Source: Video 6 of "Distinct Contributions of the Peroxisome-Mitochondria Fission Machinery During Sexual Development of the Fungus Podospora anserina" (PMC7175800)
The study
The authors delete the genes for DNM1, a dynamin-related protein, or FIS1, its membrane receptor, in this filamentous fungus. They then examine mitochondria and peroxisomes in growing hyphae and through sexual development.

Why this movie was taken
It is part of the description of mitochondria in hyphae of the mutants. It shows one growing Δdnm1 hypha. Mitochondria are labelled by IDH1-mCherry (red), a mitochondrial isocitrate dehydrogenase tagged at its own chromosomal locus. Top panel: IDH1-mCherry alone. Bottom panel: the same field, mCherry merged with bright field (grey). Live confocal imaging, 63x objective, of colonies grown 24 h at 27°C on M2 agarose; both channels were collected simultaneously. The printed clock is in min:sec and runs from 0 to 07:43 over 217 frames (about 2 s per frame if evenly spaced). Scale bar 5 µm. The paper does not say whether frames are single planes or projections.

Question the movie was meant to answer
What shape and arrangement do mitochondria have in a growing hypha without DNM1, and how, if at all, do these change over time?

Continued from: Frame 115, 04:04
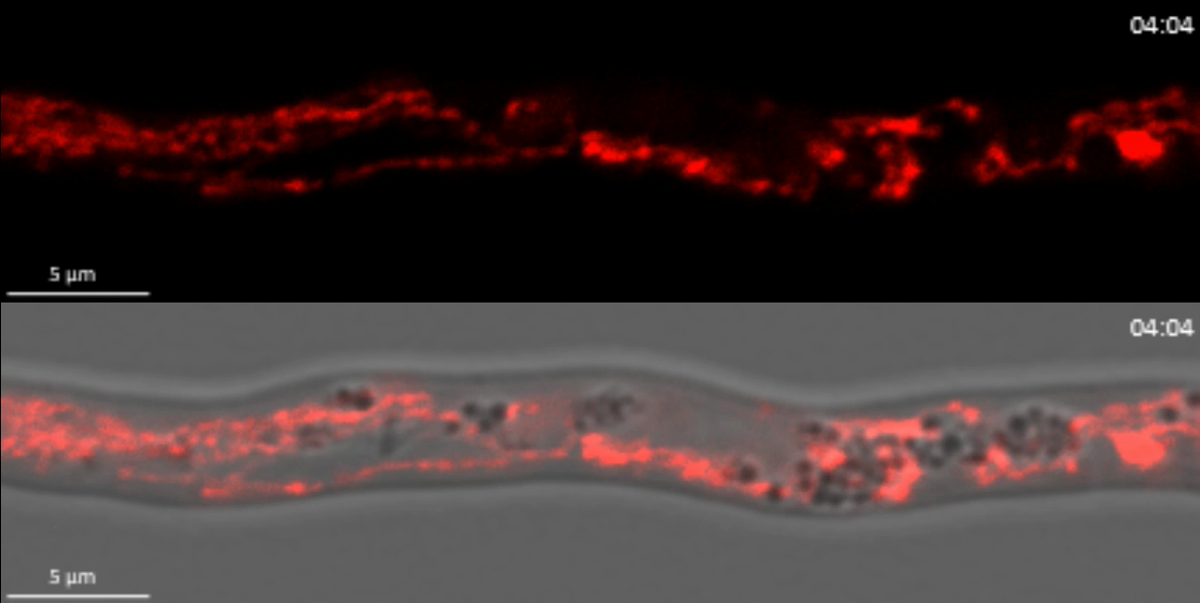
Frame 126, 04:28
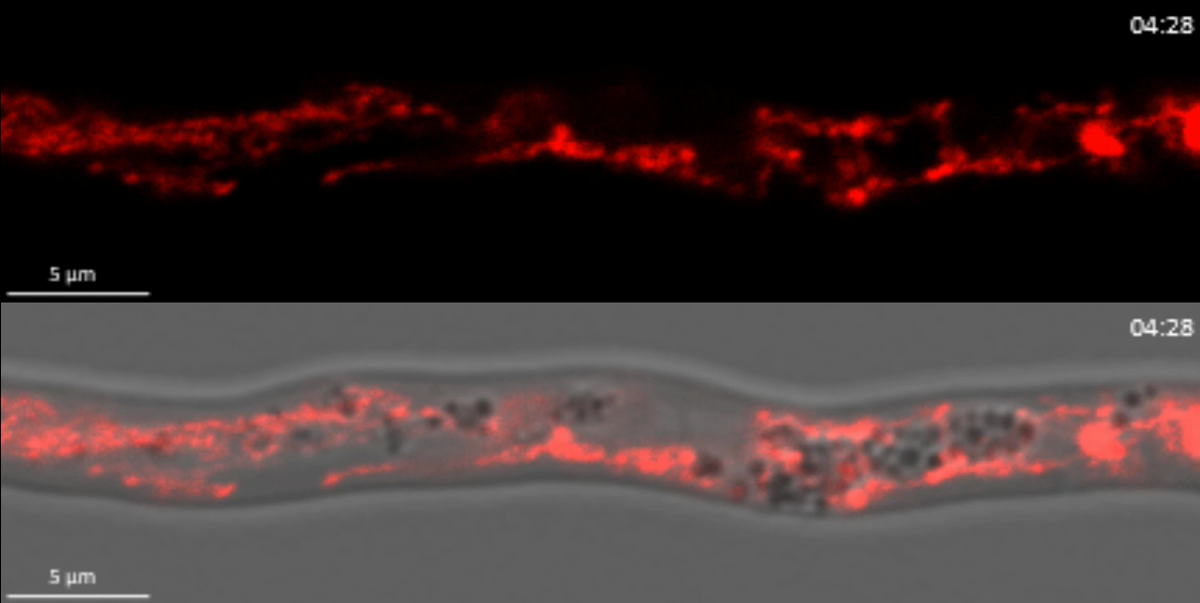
The mitochondria now move as separate units: one piece of the cortical strand slides about 3 µm toward the apex, mostly between 04:08 and 04:19. The thread behind it barely moves overall, so the small break between them widens to about 3 µm. The piece keeps roughly its length as it moves, which suggests that motor transport pulls a free or very loosely linked mitochondrion. The break was already there at 04:04, so scission was not caught; a hidden thin link remains possible. Meanwhile the thread joins the thick segment behind it, closing the faint break noted earlier.

The beading eases only slightly, and most tubules still look knotted. Behind the hoop, however, beaded pieces become a nearly continuous strand that stretches faintly toward the large mitochondrial body, again favouring hidden necks over division. This body advances about 1.5 µm intact, and a second bright mass enters behind it, so large clusters or swellings recur without DNM1. The rear granules gain 1.5 to 1.7 µm but forward ones only 0.4 to 0.9 µm, so flow remains uneven.

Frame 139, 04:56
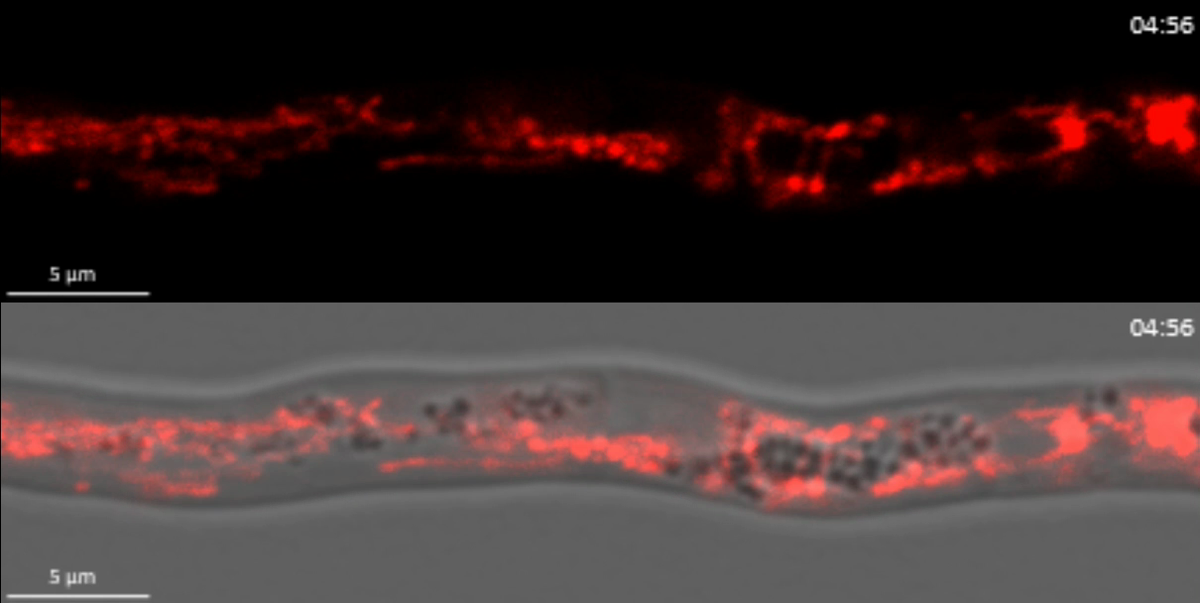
The mitochondrial thread behind the earlier break now draws back from the apex, against the forward drift. Its free end retreats about 2 µm in steps after 04:36, and the brighter and fainter stretches along it shift rearward by a similar distance, so the thread itself slides rather than merely fading at its end. The piece ahead stays roughly in place, and the gap reaches nearly 6 µm. Even without DNM1, these two therefore behave independently. The retreat begins well after the piece's jump and takes some 20 s, so a rearward motor or pull from the tubules behind is more likely than sudden recoil.

Beads become more pronounced in the thick segment and the strand behind the granules from about 04:43, while the thread stays smoother. Pearling can therefore be local, so a trigger shared along the whole hypha is not always needed.

The large mitochondrial body advances about 1.2 µm and becomes angular, with fine extensions curving around a clear oval compartment, perhaps a nucleus or vacuole. One nearly reaches the beaded strand, suggesting that this swelling or cluster is part of the tubular network. The second mass, now mostly in view, is also large, about 2 µm² in area, and undivided.

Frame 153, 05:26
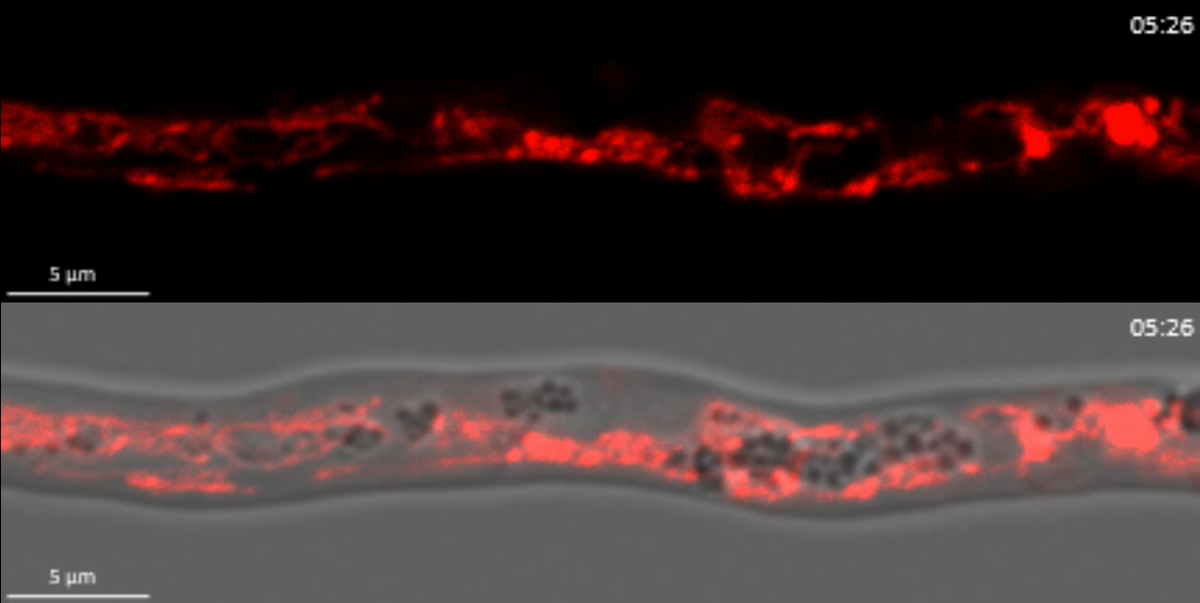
The mitochondrial thread reverses and slides toward the apex again, narrowing its gap to the piece ahead from nearly 6 µm to about 2 µm. It holds still until about 05:04, creeps forward by under 1 µm to 05:17, then makes its largest step by 05:21, about 2 µm in all. The pattern along the thread moves with its end until then, so back-and-forth transport, probably by opposing motors or by pull and release from attached tubules, explains it better than focus alone. From 05:21 the stretch behind the tip fades, and the piece's trailing end appears farther back, so focus also changes and a hidden link between the two cannot be excluded.

Farther back, the two large mitochondrial bodies advance about 1.1 and 1.5 µm, still undivided, and a bright strand joins them. The bright core of the first has shrunk to about 0.65 µm², from nearly 1 µm² a minute earlier, so it is losing bulk, perhaps into its extensions, or leaving focus. Around 05:11 a fine extension from it also reaches the beaded strand along the clear compartment, supporting a shared network. The second body, now fully visible, has rounded lobes, suggesting swelling more than a tangle, though saturated signal hides its interior. Animal cells lacking the equivalent dynamin form similar mitochondrial bulbs.

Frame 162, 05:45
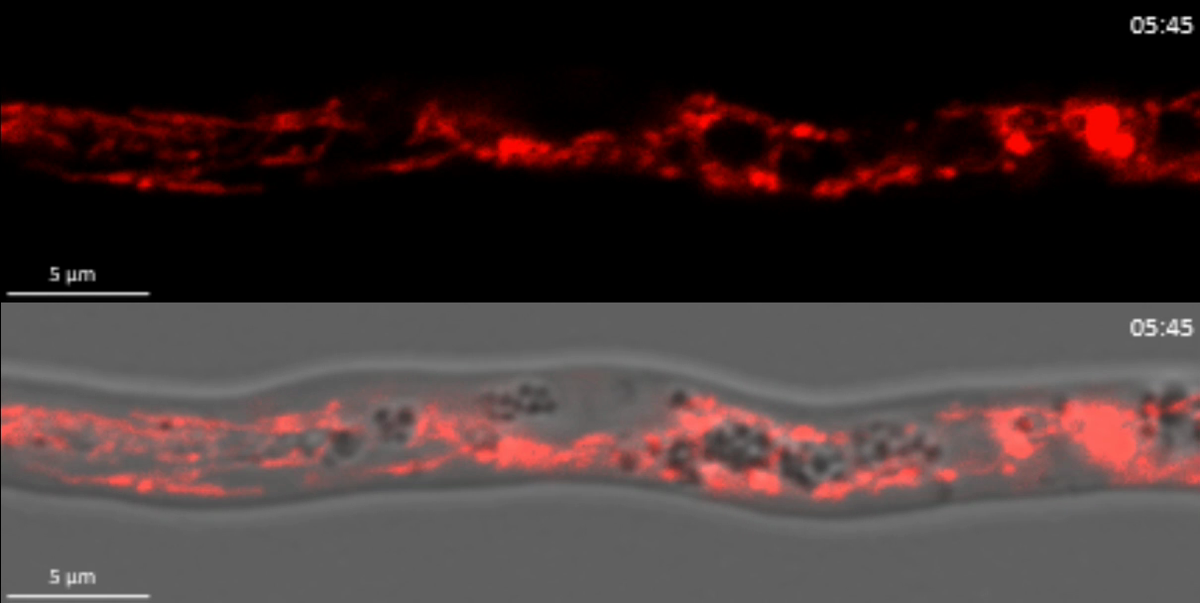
The mitochondria now show opposite states along the same hypha. Toward the apex, the speckled tangle resolves into long, smooth, nearly parallel tubules, clearest from 05:43. Around the rear granule clusters, strands break up visually into rounded beads. That strengthens the case for local pearling, although a small tilt into the focal plane could also help to reveal the forward tubules. Their alignment with the hypha's axis fits travel along, or attachment to, cytoskeletal tracks.

The first large mitochondrial body loses its angular corners and becomes a smaller round lobe beside finer loops, with the extension below it contracting to a bead. Less pull from its attached tubules could let it round up, so it is more changeable than I suggested, but a shift in focus remains possible. The second stays bulky and two-lobed as tubules arrive behind it. Most rear contents advance 0.6 to 1.2 µm, while the thread's tip gains under 0.5 µm and its middle fades. No division is demonstrable.

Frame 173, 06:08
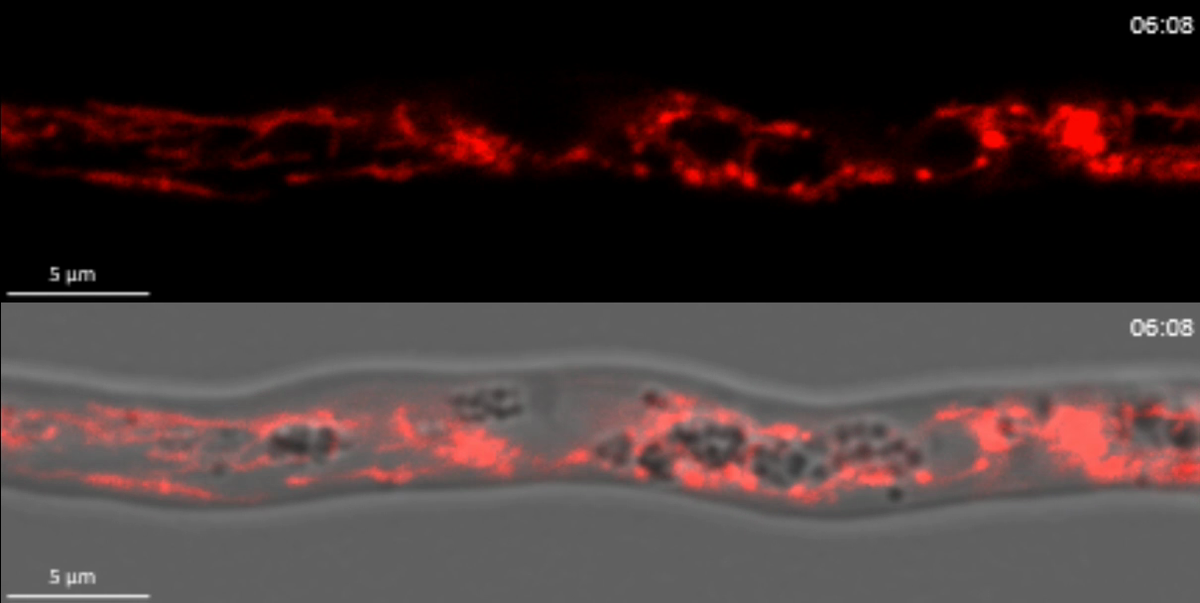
The mitochondria behind the hoop extend again around the clear oval compartment. From about 05:56 to 06:08, a fine thread grows or returns to focus between the first rounded body and the bead ahead of it, almost spanning the gap. The contraction I noted was therefore not a lasting loss of that link, which again favours reversible thinning or focus over division. Tubules also outline the neighbouring granule cluster more completely by 06:08, probably draping around it.

Toward the apex, the tubules stay long and largely smooth, and the thread's gap to the piece ahead shrinks to under 1 µm. A granule group jumps about 2 µm within 4 s, to lie beside another, then slows sharply, whereas most contents drift only 0.8 to 1.3 µm in 23 s. Such selective bursts suggest motors. The strand linking the forward mitochondrial patch to the hoop region thins to faint pieces, perhaps stretched as the patch moves ahead, or out of focus. Both large bodies advance about 0.9 µm, still undivided.

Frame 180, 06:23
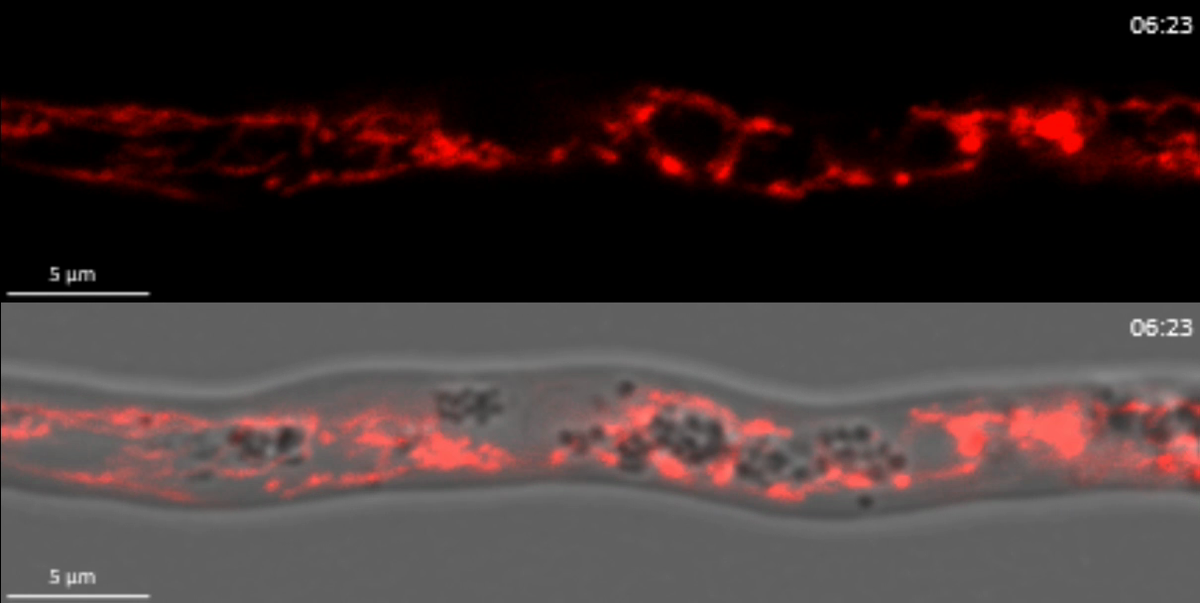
The mitochondria behind the hoop now keep a visible connection as they drift forward. The fine thread around the clear oval compartment persists, and by 06:23 it joins the first large body to the bead ahead in one nearly continuous line. Body and bead each gain about 0.8 to 0.9 µm, so they probably travel as one linked unit, a thin neck between swollen parts that can survive without DNM1.

The first granule cluster gains an almost closed, beaded mitochondrial ring, while tubules around the next one become patchier. Beside the second body, the lower strand fades, mostly after 06:19; focus or sliding explains this as readily as separation.

Toward the apex, the thread tip advances about 0.6 µm, but the trailing end of the piece ahead appears about 2 µm farther forward, reopening the gap to over 2 µm. They are either moving separately or partly leaving focus. The distance between the forward patch and hoop hardly changes as their link becomes scattered beads, so pearling or focus now seems likelier than the stretching I suggested.

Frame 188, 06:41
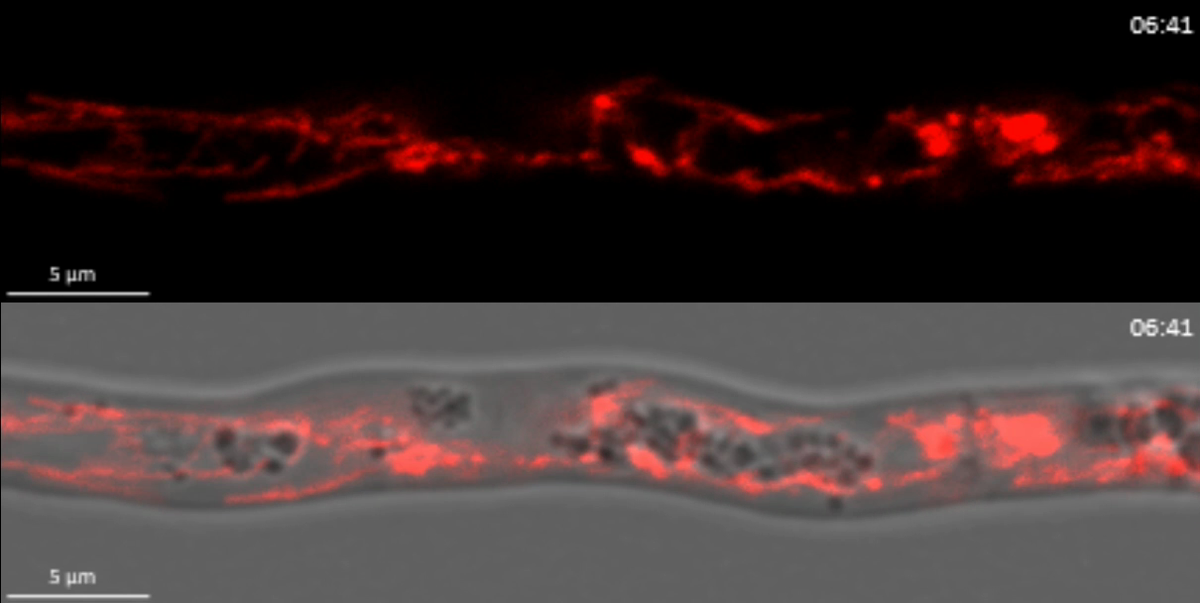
The mitochondria drift forward together, with smooth tubules ahead and a slight easing of the beads around the granule clusters. Both large bodies, the bead ahead of them and the nearby granules each advance about 1 µm in 18 s, so this stretch moves nearly as a unit. The thread's tip goes faster, about 1.5 µm at a fairly steady pace. The trailing end of the piece ahead advances similarly, so their gap stays just over 2 µm, and shared drift plus motor pull is plausible for both.

The ring around the first granules loses its closed, beaded outline as smoother tubules extend rearward from it, and the scattered beads linking it to the forward patch draw into a nearly continuous but still knotted line. This again fits reversible pearling or focus. Beside the second body, the lower strand reappears and reaches about 2 µm toward the apex, arguing against its loss by separation. The fine thread between the first body and the bead dims, but most of it can still be traced at 06:41, so there is no sign of a cut.

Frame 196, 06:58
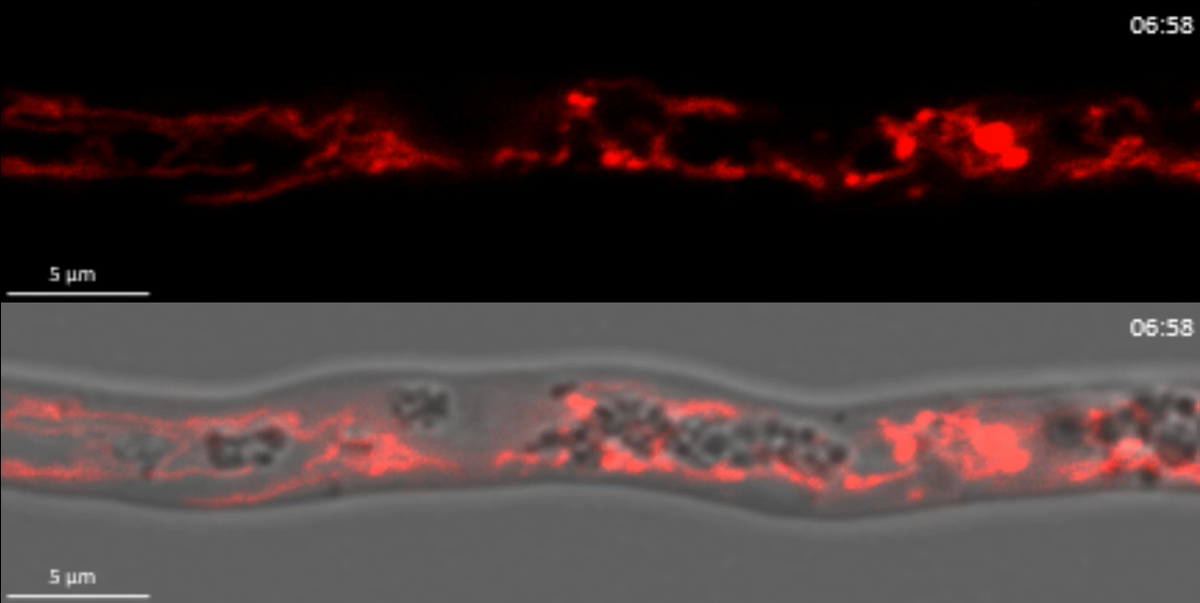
The first large mitochondrial body now partly opens out, still without visible division. As both bodies drift about 1.1 µm toward the apex, it changes from a round lobe into a narrower, bent form, and looped tubules appear between it and the second, clearest from 06:47 to 06:51. It could be a clump or folded tubule loosening, or a swelling that deflates or tilts. My swelling-over-tangle reading applied to the second body, which stays bulky and two-lobed.

The bead ahead brightens rearward into a short rod almost reaching the first body, so the faded neck was probably refilling or refocusing. In contrast, a gap of about 1.5 µm opens from 06:47 in the link between the forward patch and hoop. Patch and hoop advance almost equally, so stretching is unlikely; thin necks or focus remain likelier than proven scission. The lower strand beside the second body fades again by 06:56.

The forward thread's tip gains about 1.6 µm, roughly twice most granules, favouring motor pull.

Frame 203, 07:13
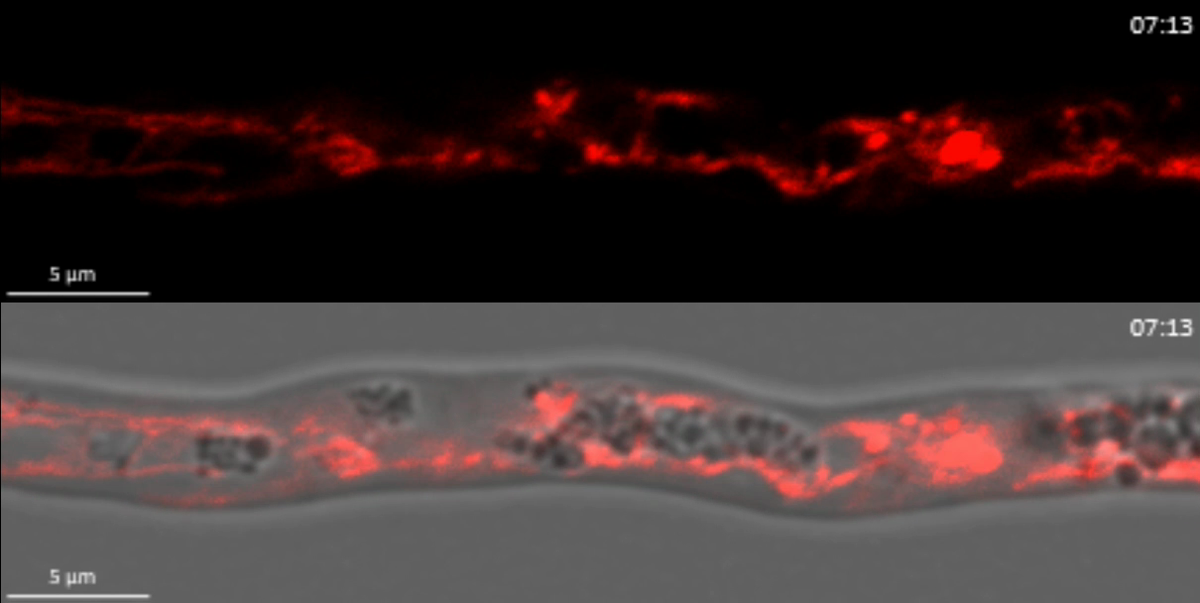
The mitochondria regain visible continuity as they drift toward the apex, again weakening the case for division. From about 07:00, faint pieces fill the 1.5 µm break between the forward patch and hoop, leaving a nearly continuous beaded line by 07:13. Patch and hoop each advance about 1.1 µm, so the link was not closed by one end catching up; a thin neck refilling or refocusing fits better, although fusion is not excluded.

Farther back, the rod behind the hoop joins the strand ahead by 07:09 and reaches almost to the first large body. That body extends a forward limb, so tubules now border the clear oval compartment on two sides, as if draped around it. The second body stays two-lobed and undivided, and the lower strand behind it sharpens again, so its earlier fading was probably focus.

Transport remains uneven: two neighbouring granule groups near the patch gain about 1.4 and 0.4 µm, which bulk flow alone would not easily explain.

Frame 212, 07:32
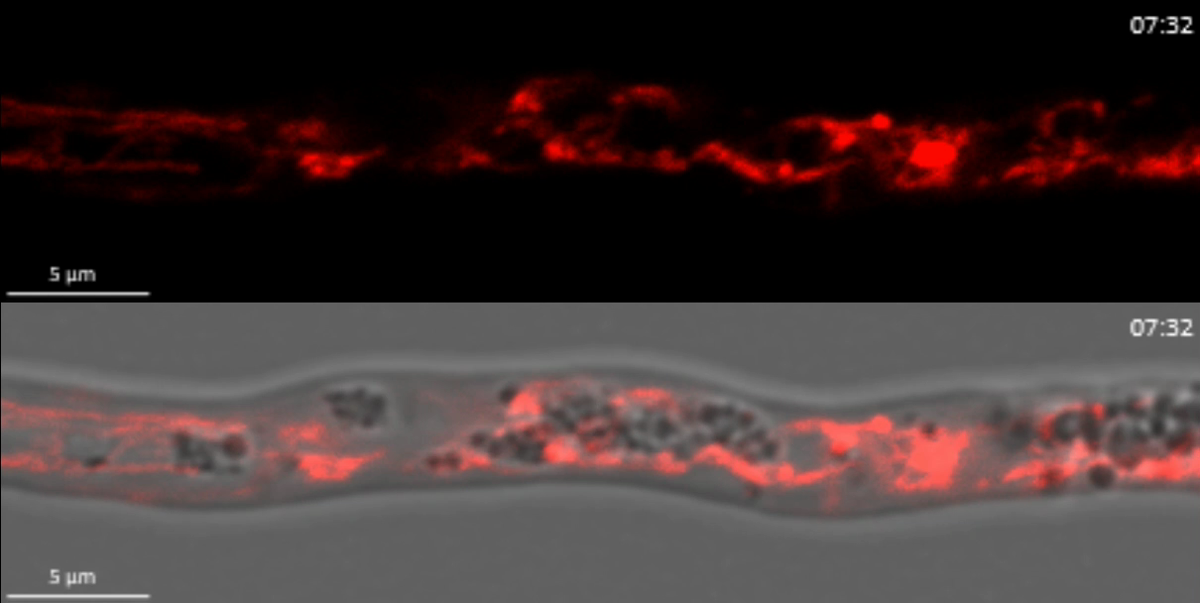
The second large mitochondrial body now loosens as the first did earlier, again without visible division. It keeps two lobes until about 07:21. Then the smaller rear lobe loses its outline, leaving one bright core with fine loops around it by 07:32, while the whole drifts about 1.1 µm toward the apex. A clump unfolding, or a lobe emptying into attached tubules, would fit, although tilting could also hide the lobe. This weakens my reading of it as a stable swelling. A compact core remains, so swelling is not excluded.

The link between the forward patch and hoop fades again from 07:17, leaving a faint gap of roughly 2.5 µm; its repeated loss and return favours thin necks or focus over proven scission. Tubules reappear around the hoop's granules, and smooth parallel ones persist ahead.

Most contents advance about 0.8 to 1.2 µm, but a few small granules dart ahead of their cluster by nearly 2 µm between 07:26 and 07:30, probably pulled by motors.

